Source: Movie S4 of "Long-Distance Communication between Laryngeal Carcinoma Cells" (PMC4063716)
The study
The authors grow primary cells from a human laryngeal squamous cell carcinoma, study thin membranous tubes that join cells lying apart, and use patch pipettes to test the tubes' electrical properties and their permeability to dyes and other cargo.

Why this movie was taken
It is one of the siRNA permeability tests. The pair of live cells is joined by a tube of the type called TT2, formed when a rear lamellipodium of one cell attaches to a remote cell. A patch pipette holding 2 µM control double-stranded siRNA tagged with Alexa Fluor 488 is attached to cell-1; opening the patch lets the pipette solution into that cell. Green is Alexa Fluor 488 fluorescence, so it reports the labelled siRNA; the pipette itself is bright and its glow spreads around it. Single panel, widefield fluorescence, no bright-field channel. Printed clock runs from 0 to 58 min, about one frame per minute. Scale bar 20 µm.

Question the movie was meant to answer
Where does the labelled siRNA signal appear over time, does it stay in the patched cell or not, and how fast does it change in each place?

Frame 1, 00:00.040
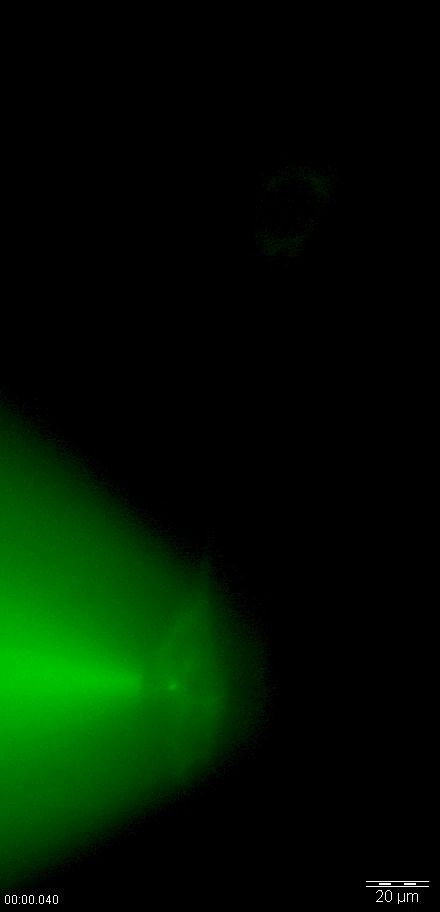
Two live laryngeal carcinoma cells, roughly 150 µm apart from body to body, are joined by a TT2, a membranous tube left where a rear lamellipodium of one cell attached to the other. The tube itself carries too little label to be seen here. Such tubes can hold cytoskeleton and cytoplasm, and in other cell types they pass ions, small molecules, vesicles and organelles. Their conductance to cargo depends on whether the far end is open or closed by membrane, perhaps with gap junctions.

The experiment tests whether double-stranded siRNA, a stiff rod of probably about 14 kDa, can leave cell-1 and reach cell-2. Even through an open tube, a thin bore this long should make delivery slow, over many minutes.

At time zero the siRNA is mostly in the pipette. Cell-1 shows only as a faint, tapered body pointing toward its partner, with a small bright spot near the pipette mouth, so either the patch has just opened or loading has barely begun; pipette glare over the cell prevents a firm choice. Cell-2 already gives a dim ring around a dark centre, probably cytoplasmic autofluorescence around an unlabelled nucleus. That is the baseline any transfer must exceed.

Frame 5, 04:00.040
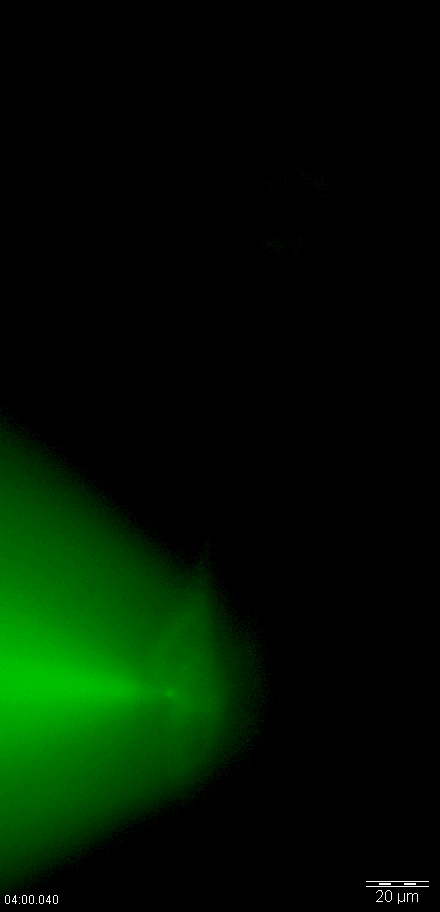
The labelled siRNA is still mostly in the pipette after 4 min, with no sign that it has reached cell-2. Over the first two minutes, the sharp break between the bright pipette shaft and the spot at its mouth softens into a narrow bridge of label. This suggests siRNA advancing through the pipette tip, perhaps into label-free solution there, although the pipette and spot also drift slightly, so a focus change could contribute.

Cell-1's body does not clearly brighten above the glare, and its pointed process toward cell-2 neither brightens nor can be traced any farther. At most, the cytoplasm just beyond the pipette mouth gains slightly in the last minute or two. No siRNA is therefore detectable at the root of the TT2 yet.

Cell-2's ring fades in uneven steps instead of gaining signal. Bleaching of autofluorescence would probably do this, which supports the earlier reading, and it means the baseline is falling. Any arrival too small to offset that loss would be hidden, so the tube's permeability remains untested.

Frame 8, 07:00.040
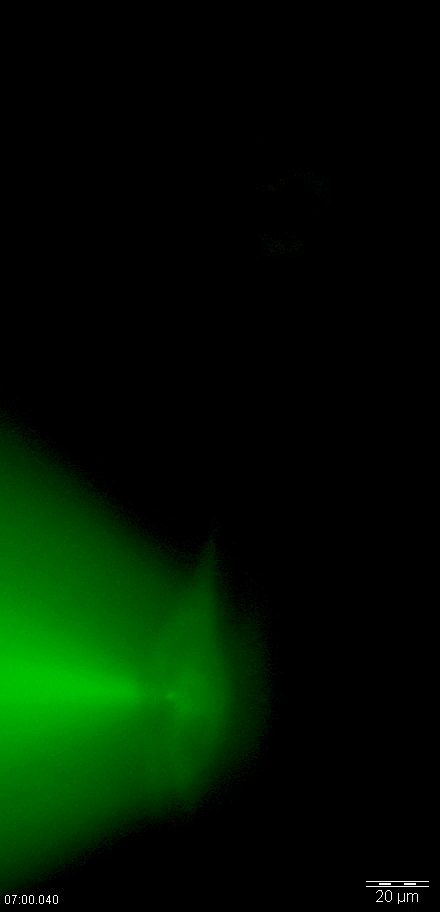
Cell-1 is now loading with siRNA, so the patch is open. Over these three minutes its body brightens gradually and its outline emerges from the glare, while the pipette shaft and the glare on its far side stay about the same. A brighter patch also spreads into the cell just beyond the pipette mouth, as expected if siRNA enters there and disperses through the cytoplasm. Whether that patch includes the nucleus cannot be told. Slow filling fits diffusion of a large molecule through a narrow tip into a large cell.

The tapered process facing cell-2 brightens in step, especially near its tip, and can now be traced about 4 µm farther. This is the first sign that siRNA is reaching the root of the TT2, although a slight shift of the process may add to the contrast. No label is resolved farther along the tube.

Cell-2's ring stays very faint with no convincing gain, so transfer is not yet detectable. The donor end is still filling, so the gradient along the tube is probably still building.

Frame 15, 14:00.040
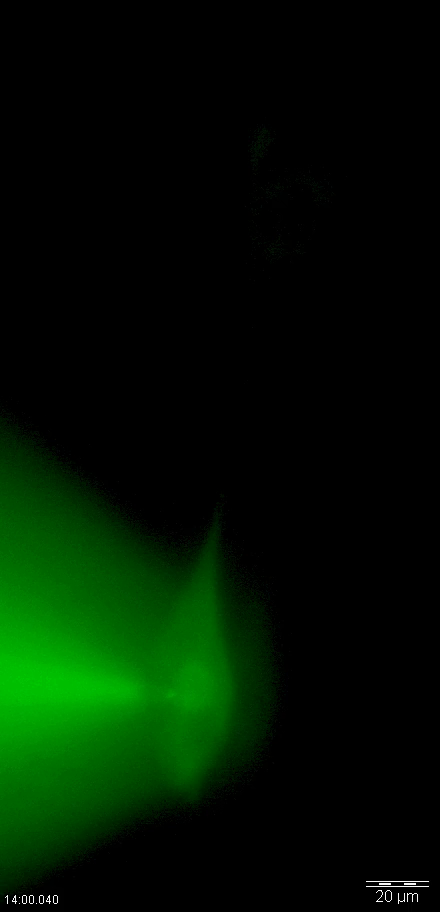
Cell-1 keeps filling with siRNA, gradually and without a jump, so the patch has stayed open. Its body now stands out from the pipette glare down to the end away from cell-2. The diffuse patch beyond the pipette mouth has become a rounded zone roughly 12 µm across, probably the nucleus: a duplex this small should be able to diffuse through nuclear pores. The cell being thickest there would look similar in widefield.

The process facing cell-2 brightens too, and label can be followed about 10 µm farther along its taper. Since the cell barely moves, this is probably siRNA rising above detection at the root of the TT2; most of the tube's length remains unresolved.

Cell-2's ring flickers without a sustained gain, but a very faint patch emerges by 13–14 min on its side away from cell-1. This could be the first siRNA arriving, or a refocused or shifting autofluorescent region. It is too close to noise to call transfer, and must keep growing to count.

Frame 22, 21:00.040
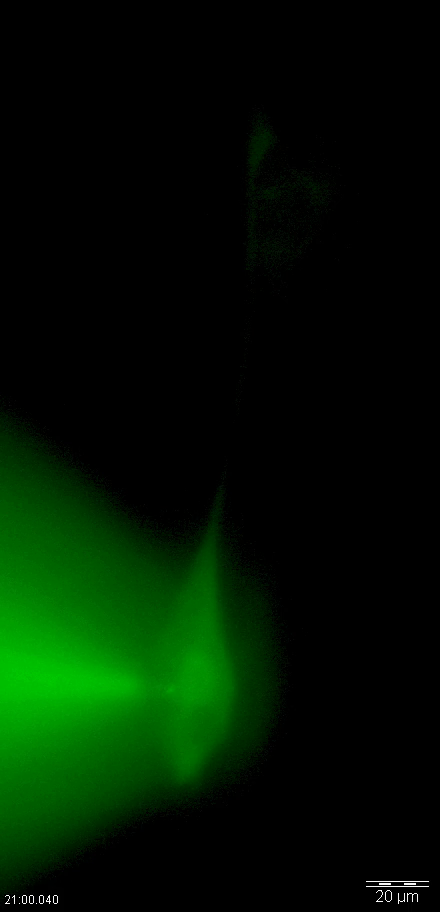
Labelled siRNA is now crossing the TT2 and reaching cell-2. The faint patch seen at 13–14 min passes the test set for it: it brightens steadily from 14 min onward, which refocused or bleaching autofluorescence would not readily explain. A line along cell-2's margin appears by about 15–16 min, and from about 17–18 min pieces of the tube itself show as a broken thread from cell-1's process to that line, which continues to the patch. A leak through the medium would not trace this path. The patch shows before the tube probably because the bore holds too little label to see, and the delay fits slow diffusion over this length; between HeLa cells joined by tubes, siRNA also appears in the second cell about 10 min after the first (PMC4710989).

Cell-2's ring reverses its earlier fading, staying above its recent flicker from about 15 min and roughly tripling by 21 min, and its dark centre begins to lift in the last few minutes. Some siRNA is therefore probably already in the main cytoplasm, though far less visibly than at the margin, where a lamella or a tube extension lying against cell-2 may fill first.

Cell-1 stays loaded with only modest further gain, while its end away from cell-2 retracts by roughly 5 µm.

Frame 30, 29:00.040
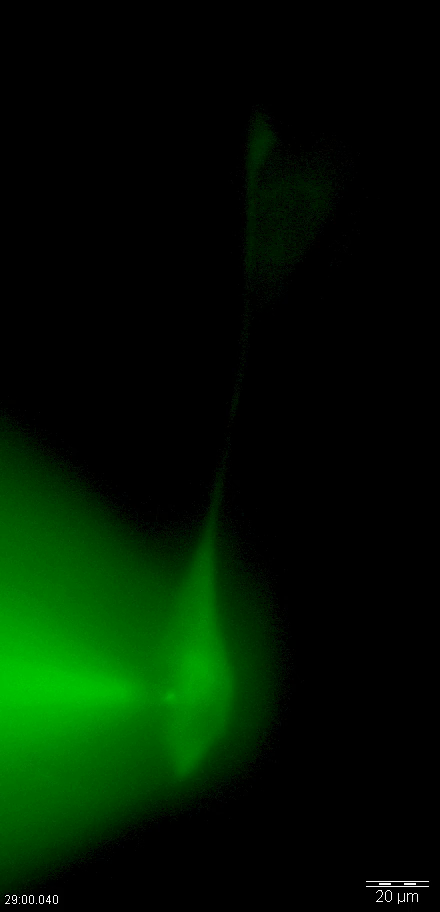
The siRNA is now plainly filling cell-2's main body. Between 21 and 29 min the body brightens about threefold, gradually, and its formerly dark centre fills until the ring gives way to a faint, nearly even glow. Falling autofluorescence could not do this. Labelled duplex is probably spreading through the cytoplasm and perhaps into the nucleus, although cytoplasm above and below the nucleus would also fill the centre in widefield.

The TT2 changes from a broken thread to an almost continuous line, clearest after about 26 min, as expected if siRNA is building up along its bore. The early patch gains nearly as much signal as the body but from a much higher start, and its rise slows to about half its earlier rate. This small compartment is probably approaching the level set by the tube end beside it, while the larger body behind it is still filling.

Cell-1 stays far brighter than cell-2 and still gains slowly, with a few micrometres' further retraction at its far end. The gradient therefore still favours transfer, but these frames cannot distinguish an open tube from a junction-closed one.

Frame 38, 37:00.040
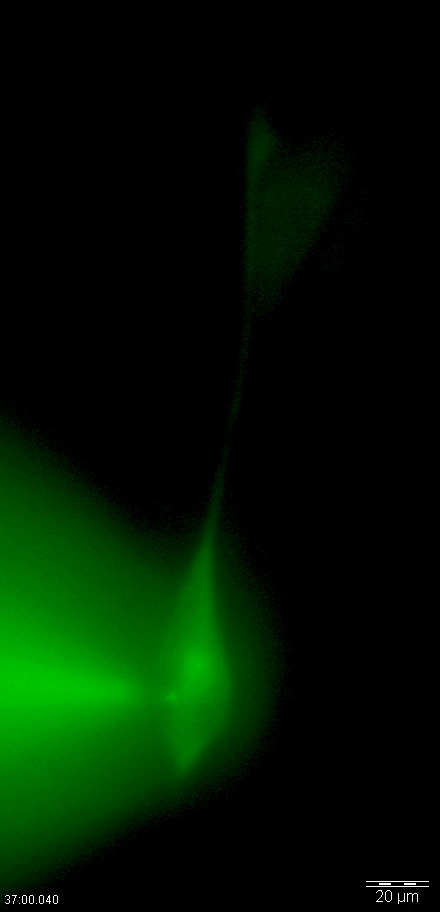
The TT2 keeps feeding siRNA into cell-2, whose body brightens gradually over these eight minutes, with no jump and no sign of a plateau. Its outline firms into a wedge that narrows toward the tube, and the glow stays nearly even, with no dark nucleus returning and no strong gradient away from the entry point. This suggests that label mixes within cell-2 faster than the tube supplies it, making the tube the bottleneck. A duplex this size should diffuse along roughly 70 µm of open bore in minutes, so the slow filling probably reflects the bore's small cross-section, or a partial barrier, more than its length alone.

The tube remains a continuous faint line, and the early marginal patch gains less than the body. A trace of signal beyond cell-2's free edge may be a thin lamella filling, but is near noise.

Cell-1 holds its shape and changes little, although its presumed nuclear zone stands out slightly more. Much of the light over cell-1 is pipette glare: allowing for the glare present before loading, its cytoplasm is only very roughly twice as bright as cell-2's body. That still leaves a gradient for net transfer, but a shrinking one.

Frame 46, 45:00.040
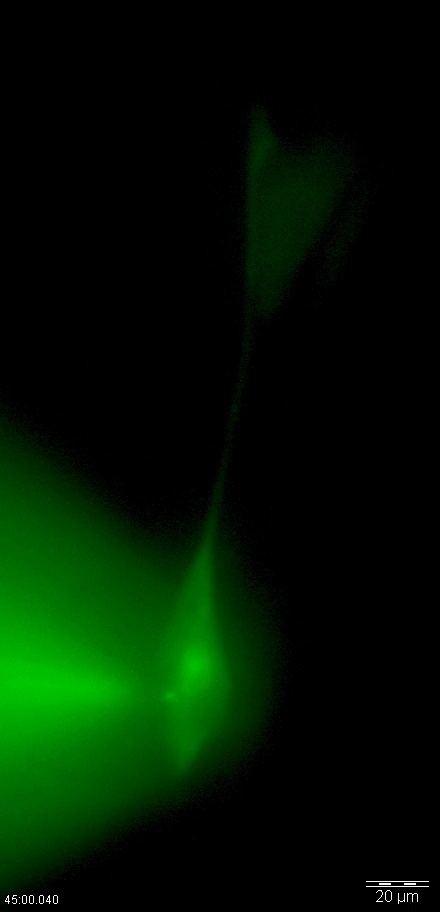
The TT2 is still delivering siRNA, and cell-2 has not reached a plateau: its body brightens evenly by about a quarter through these eight minutes, though roughly a third more slowly than before, while the tube stays a continuous faint line of nearly constant brightness. Label is therefore still passing through the bore into cell-2's larger volume, down a gradient that is probably flattening. The trace beyond cell-2's free edge persists and strengthens into a faint band, separated from the body by a darker gap. It is probably a thicker rim or ruffle of a thin lamella now filling with siRNA, although a separate neighbour cannot be excluded.

In cell-1, the cytoplasm dims slightly, and the bright end of the pipette column draws back about 3 µm from the mouth. Resupply through the tip may be weakening, though a tilt or focus change of the pipette could look the same. Meanwhile a compact focus, on the tube-facing side of what looked like the nuclear zone, keeps brightening as the rest of that zone fades slightly. Loading alone should raise all parts together, so siRNA or its label may be retained there, in or beside the nucleus; local thickening could contribute. Allowing for glare, cell-1's cytoplasm is only modestly brighter than cell-2's body.

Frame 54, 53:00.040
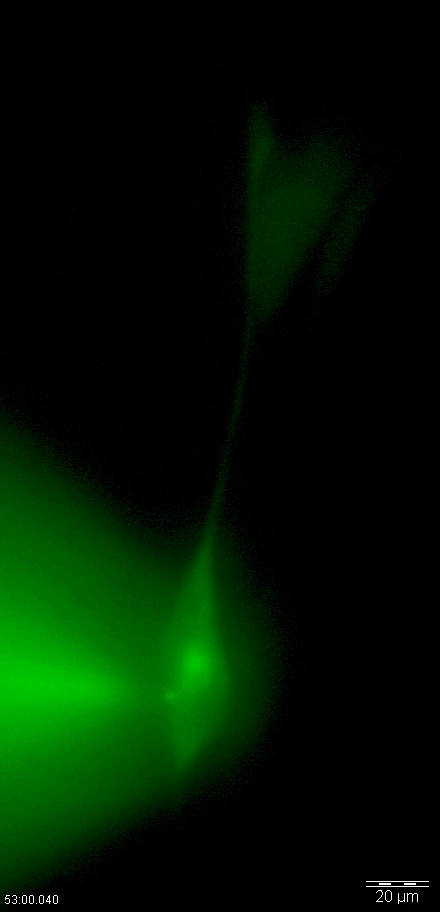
The TT2 still holds a continuous line of siRNA and goes on filling cell-2, whose body gains about a sixth over these eight minutes, more slowly than before but well beyond the flicker between frames. With the band beyond its free edge included, cell-2's side gains label almost as fast as in the previous eight minutes, so spread into that extra volume may explain part of the body's slowing. The early patch no longer brightens and is being overtaken by the thicker body.

The band roughly doubles in brightness and can be traced over a greater length, but its crest does not move outward. Its rise after the body's filling fits siRNA spreading into the thicker rim of a thin lamella, the darker gap being sheet too thin to show much label. A neighbour loaded through cell-2 remains possible.

In cell-1, the focus beside the pipette mouth becomes a little brighter and more compact while most of the cytoplasm dims slightly and the bright pipette column withdraws further. This modestly supports local retention; after lipoplex delivery in other cells, label leaving the cytosol collects in perinuclear structures, partly as degraded siRNA (PMC4482072). Allowing for glare, the two cells' cytoplasm is now similarly bright, so the remaining gradient may be small, although cell thickness makes this uncertain.

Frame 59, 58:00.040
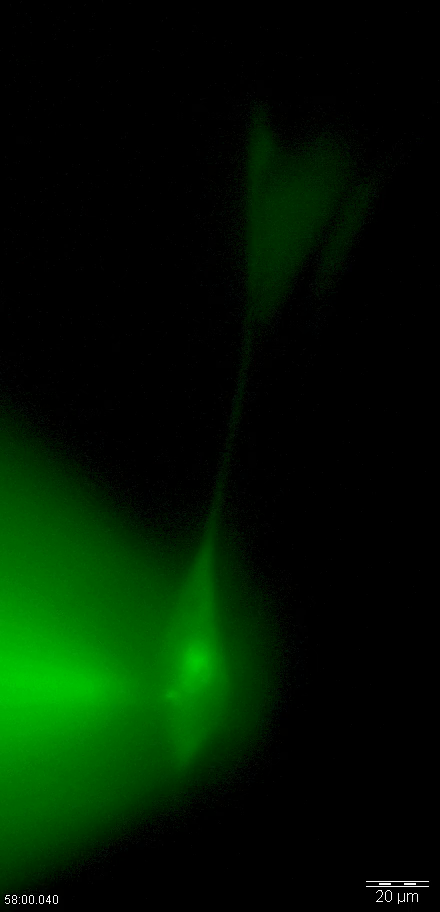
The TT2 is still passing siRNA at the end. Cell-2's body gains about another fifteenth of its signal in these five minutes, slowly but steadily, and the band beyond its free edge brightens by about a quarter while keeping its place, so that compartment is still filling. No plateau has been reached. The tube remains continuous and faintly filled, while the early marginal patch stays level and the body now slightly outshines it. Cell-1's cytoplasm is nearly steady, and its compact focus scarcely brightens, as if local retention were levelling off. Much of the remaining contrast between the cells is pipette glare, so the slower filling probably reflects a gradient that has narrowed; bleaching or degradation need not be invoked.

Overall, the label did not stay in the patched cell. It loaded cell-1 from about 5–7 min and reached cell-2's margin at about 14 min. It became detectable in cell-2's body from about 15–19 min, then rose gradually for some 40 min, with progressive slowing. This TT2 is therefore permeable to the label, but fluorescence alone cannot prove that the duplex arrived intact or which type of junction it crossed.

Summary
Two laryngeal carcinoma cells are joined by a TT2 spanning roughly 70 µm. The patch pipette fills cell-1 with labelled siRNA, and the tube lets the label pass down its gradient into cell-2. At 0–4 min the label is mostly in the pipette, and cell-2 shows only a dim ring, probably autofluorescence, which fades. Cell-1's body and pointed process load visibly by 7 min and keep gaining, more slowly, to about 35 min. A patch at cell-2's margin emerges at 13–14 min and grows, and pieces of the tube show from about 17–18 min. Cell-2's ring and centre begin to gain at about 15–19 min, and between 21 and 29 min the body brightens about threefold and its dark centre fills. It then keeps brightening evenly to 58 min at a falling rate, without a plateau. Label seems to mix within cell-2 faster than the TT2 supplies it, making a narrow bore or a partial barrier the probable bottleneck. The slowing probably reflects a narrowing gradient: cell-1's cytoplasm dims slightly after about 37 min and, allowing for pipette glare, ends about as bright as cell-2's body. Diffusion is the simplest explanation, but active transport was not tested.

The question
The labelled siRNA signal does not stay in the patched cell. It rises in cell-1 within about 7 min, reaches cell-2's margin at about 14 min, and is detectable in cell-2's body from about 15–19 min. The body then fills gradually and without a jump, fastest between 21 and 37 min and at under half that rate by the end. The 0 and 7 min frames give the baseline; 29 min shows a labelled tube and filled recipient; 45 and 58 min show the slower continuing rise. The movie answers clearly where the signal goes and roughly when. It answers rate only partly, because pipette glare, bleaching, unknown cell thickness and the detection limit blur onset and amount. It cannot show intact duplex, gene silencing or the type of junction.

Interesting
First, cell-1 develops a compact bright focus, clear at 45 and 58 min, on the tube-facing side of the broader zone first taken for the nucleus, while most of its cytoplasm dims slightly. Label may be retained in or beside the nucleus; cell-2 shows no such focus. Confidence is moderate for accumulation, low for location. A nuclear stain, confocal sections and a free-dye control would test it.

Second, cell-2's margin fills before its body: the patch is about twice as bright as the body at 29 min, then levels off, and the body slightly outshines it at 58 min. The TT2 may run along cell-2 and open, or form a junction, near that patch. Confidence is high for the order, low for the site. Membrane dye, connexin staining and junction blockers would help.

Third, a band beyond cell-2's free edge appears by 37 min and brightens to the end without moving, across a darker gap. It could be a lamella's thick rim or a neighbour receiving label onward. Confidence is low; phase contrast or membrane labelling would distinguish them.

Fourth, from about 30 min the bright end of the pipette column withdraws several micrometres from the mouth while the spot there stays put. Partial clogging, dilution in the tip or a tilt of the pipette could do this. If supply weakened, cell-1 was no longer a constant source. Confidence is moderate for the change, low for the cause; access resistance recorded through the run would test it.

